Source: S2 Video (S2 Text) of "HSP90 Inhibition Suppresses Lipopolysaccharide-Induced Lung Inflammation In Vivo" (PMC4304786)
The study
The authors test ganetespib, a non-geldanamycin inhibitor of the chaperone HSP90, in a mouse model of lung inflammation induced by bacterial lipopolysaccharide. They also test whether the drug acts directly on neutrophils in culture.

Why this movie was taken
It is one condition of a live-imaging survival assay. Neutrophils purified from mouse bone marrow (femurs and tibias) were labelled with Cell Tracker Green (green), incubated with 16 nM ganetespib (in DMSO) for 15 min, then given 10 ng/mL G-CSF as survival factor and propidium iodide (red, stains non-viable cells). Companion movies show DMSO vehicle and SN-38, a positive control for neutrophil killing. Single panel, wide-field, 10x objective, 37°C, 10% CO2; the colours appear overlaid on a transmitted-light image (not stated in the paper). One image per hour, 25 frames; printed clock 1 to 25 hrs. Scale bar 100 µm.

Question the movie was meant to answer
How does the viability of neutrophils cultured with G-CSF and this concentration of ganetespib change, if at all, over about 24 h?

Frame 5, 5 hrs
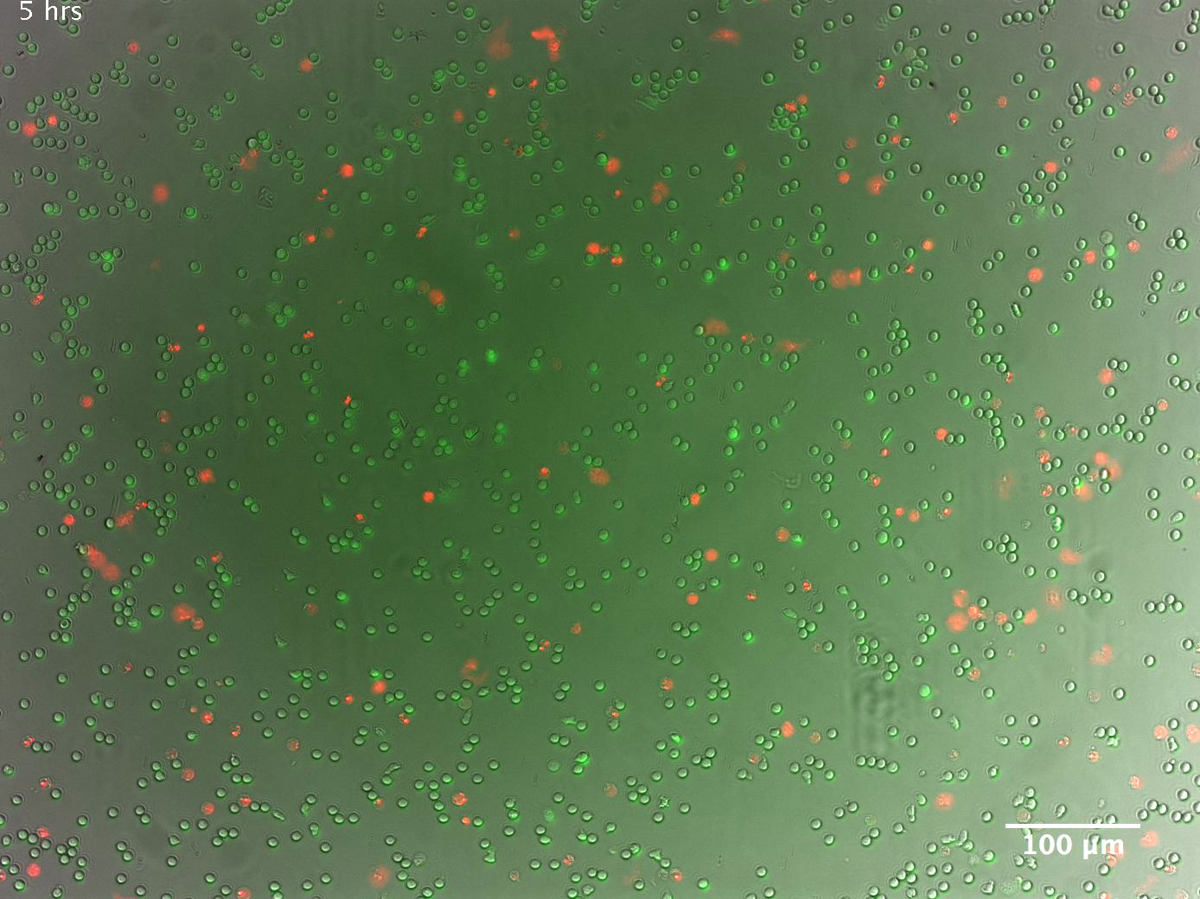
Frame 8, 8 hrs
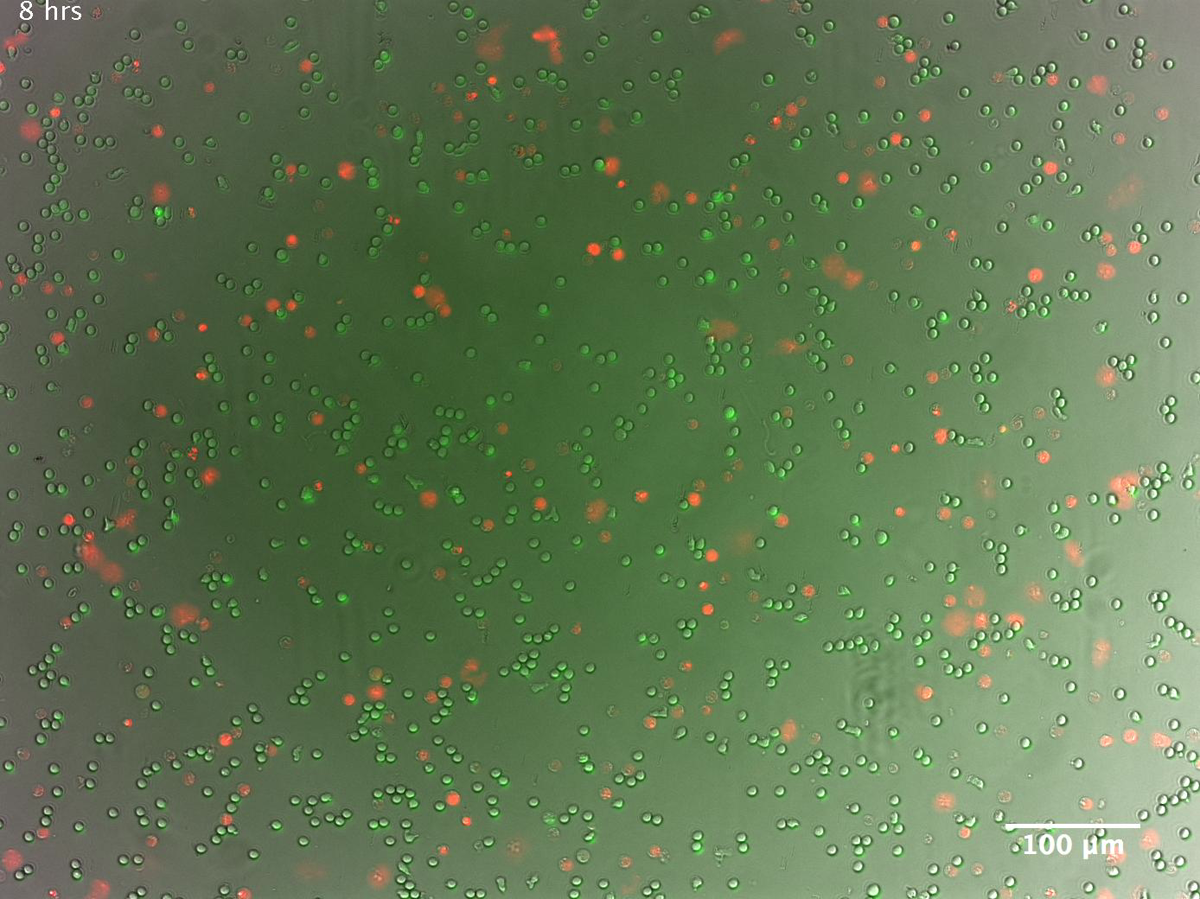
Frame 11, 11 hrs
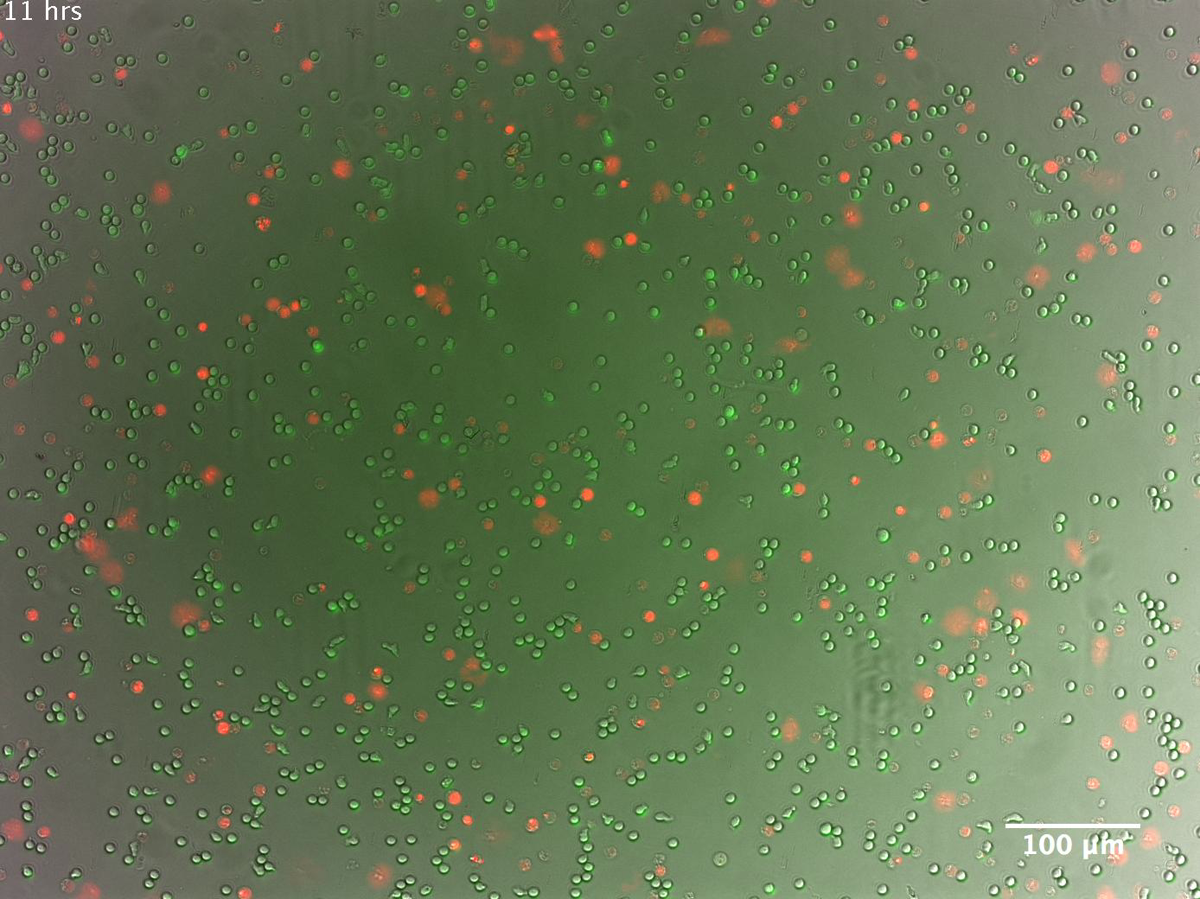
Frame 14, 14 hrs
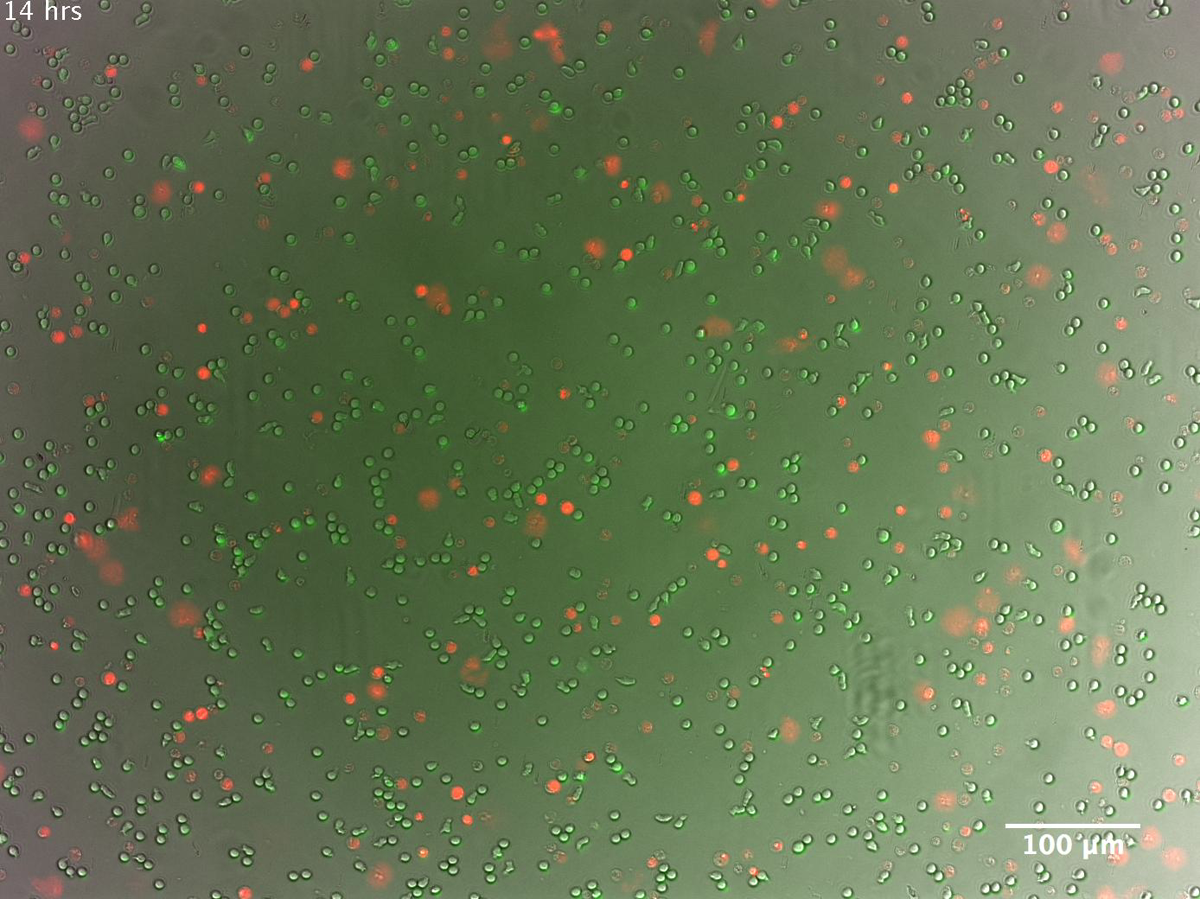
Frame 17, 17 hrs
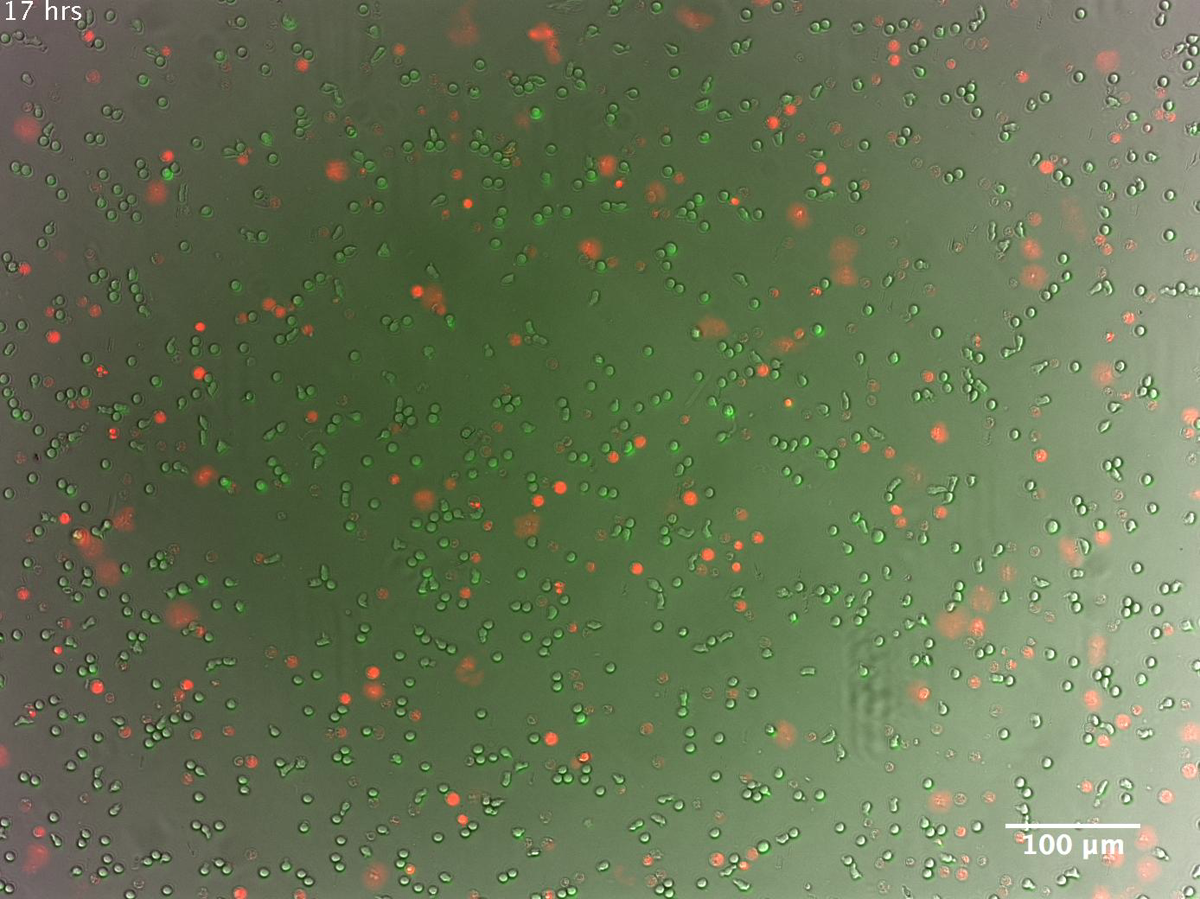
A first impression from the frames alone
Corpse fate seems to depend on when the membrane failed: those dead by about 3 h become broad and hazy, later ones mostly stay compact or fade. In the close-up, most of the roughly eight neutrophils already propidium-positive at 3 h can be matched by position to broad, hazy corpses that persist to 25 h. One stays compact until 8 h and swells by 9 h. A corpse first staining at 4 h just above the lower edge stays compact to 25 h. Many corpses first staining after about 8 h also stay compact for hours or become pale ghosts, and few become equally broad. The notes describe different fates but do not link them to time of death. Inference: early deaths may be primary lysis of cells damaged during isolation, whose uncut chromatin can decondense, whereas later deaths follow apoptosis with nuclear condensation and DNA cutting. NET-like release limited to the early, freshly plated state is an alternative. If so, propidium-positive cells mix two death modes, and a drug effect should be scored separately in each.

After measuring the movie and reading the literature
Neutrophils dead at the start become hazy clouds
In four of five movies, 46 of 59 tracked neutrophils already staining as dead in the first image spread into broad, hazy clouds within hours, while 121 of 143 tracked corpses first staining from 6 hours on stayed compact; a fifth movie, with the toxic control drug, did not show this.

The cause could not be tested: the movies carry no caspase, histone or nuclease marker and no z-stack. What can be tested is whether corpse shape depends on when propidium entered, and in this movie it does.

Among tracked bright corpses compared at equal age (6-9 h after first staining), 16 of 20 already red in the first image became broad, 7 of 19 first red at 2-3 h, 4 of 32 at 4-5 h and 3 of 67 from 6 h on. Working backwards, 25 of 42 hazy objects at 25 h trace to the first 3 h against 9 of 117 compact ones. This is a gradient led by hour 1.

It is not a ganetespib effect: hour-1 corpses become broad in vehicle with G-CSF (8/11), vehicle with GM-CSF (9/9) and ganetespib with GM-CSF (13/19). In those three movies, however, corpses of hours 2-3 (11/40) look like late ones (19/76), so only the hour-1 claim carries over. The pooled hour 1-3 odds ratio there is 3.5, p = 0.0007, but vehicle with GM-CSF is not significant alone, its back-trace shows no clear difference (7/24 against 4/19), and lost tracks could remove the pooled-cohort effect in the companions.

Focus alone is unlikely: sharp compact corpses lie beside hazy ones, which hold sharp debris and are more elongated. Some blur remains possible.

The best reading, at about 55%, is that cells broken before or during plating swell and leak chromatin, whereas most later ones follow apoptosis; several first red at about 4-6 h begin as bright fragments. Two results do not help it. Total red rises almost as much in compact hour-1 corpses as in broad ones, and after matching for total red the early-late difference is not significant. Early NET release or an early-dying cell type with more stainable DNA therefore stay open.

The source paper plots only percent PI-positive cells (Fig. 4B). PMC13012954 already describes mouse marrow neutrophils DNA-positive at time 0 turning into NET-like clouds in all conditions, attributed to necrosis. New here are the counts by hour and the contrast with later corpses: a known kind of event, useful as a warning when scoring dead cells or NETs.

In SN-38 only 1 of 20 isolated hour-1 corpses became broad, against 43 of 56 elsewhere, in one movie with crystals. The decisive test is to lyse neutrophils by freeze-thaw, add SN-38 or vehicle, and measure spreading.

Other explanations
1. NET release soon after plating: about 15%. Fits early swelling, and PMC5423591 says necrotic and apoptotic cells keep their DNA inside. Against: red before spreading and mostly already red at the first image; the published marrow counterpart occurred in all conditions. PI-first release, as with ionomycin in a check, is not excluded.
2. A different cell type, or cells with more stainable DNA, dying first: about 12%. Broad corpses carry about 2.5 times the red of compact ones in three movies (1.2 times in DMSO+GM-CSF), and matching for red removes a significant early-late difference. Purity >98% does not exclude it, as hour-1 corpses are few. Total red is itself measured in a window that favours broad objects.
3. Height or focus: about 8%. Focus shifts between frames 2 and 3. Against: sharp compact corpses beside hazy ones and sharp debris on hazy ones, elongated outlines (median aspect 1.27, n = 28, against 1.10, n = 74), gradual spreading. No z-stack; some blur is possible.
4. Age of corpse: about 3%; cohorts differ at equal age.
5. Tracking loss as whole cause: about 5%; not needed in main (worst case p = 0.024), but it could remove the hour 1-3 pooled effect in companions.

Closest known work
PMC13012954 (opened), nearest: mouse bone marrow neutrophils, live DNA dye; an 'unexpected non-viable cell phenotype' in all conditions, DNA-positive at time 0, becoming a NET-like DNA cloud, read as necrotic cells. Same cells, start, cloud and independence of treatment. Left as new: counts by hour of first staining and contrast with later corpses; the SN-38 exception.
PMC5423591 (opened): human neutrophils; slow DNA leak after PI entry with ionomycin, DNA said to stay inside in necrosis or apoptosis; partly contradicts the necrosis reading.
PMC4649531 (opened): HeLa; less caspase-activated DNase gives more DNA release. Analogy only.
PMC9679651 (opened): spontaneous NETosis; no link to time of death seen.
PMC6138659 (not opened, search abstract only): chromatin swelling in NET release.

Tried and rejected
First linker broke many tracks and was replaced by a brightness-aware one. Frame-25 back-tracing supports main (25/42 against 9/117) but is weak in companions. Flux matching gave no significant early-late difference. Crowding did not explain the SN-38 exception. The red-signal rise was dropped as evidence for uncut DNA because compact hour-1 corpses brighten nearly as much.

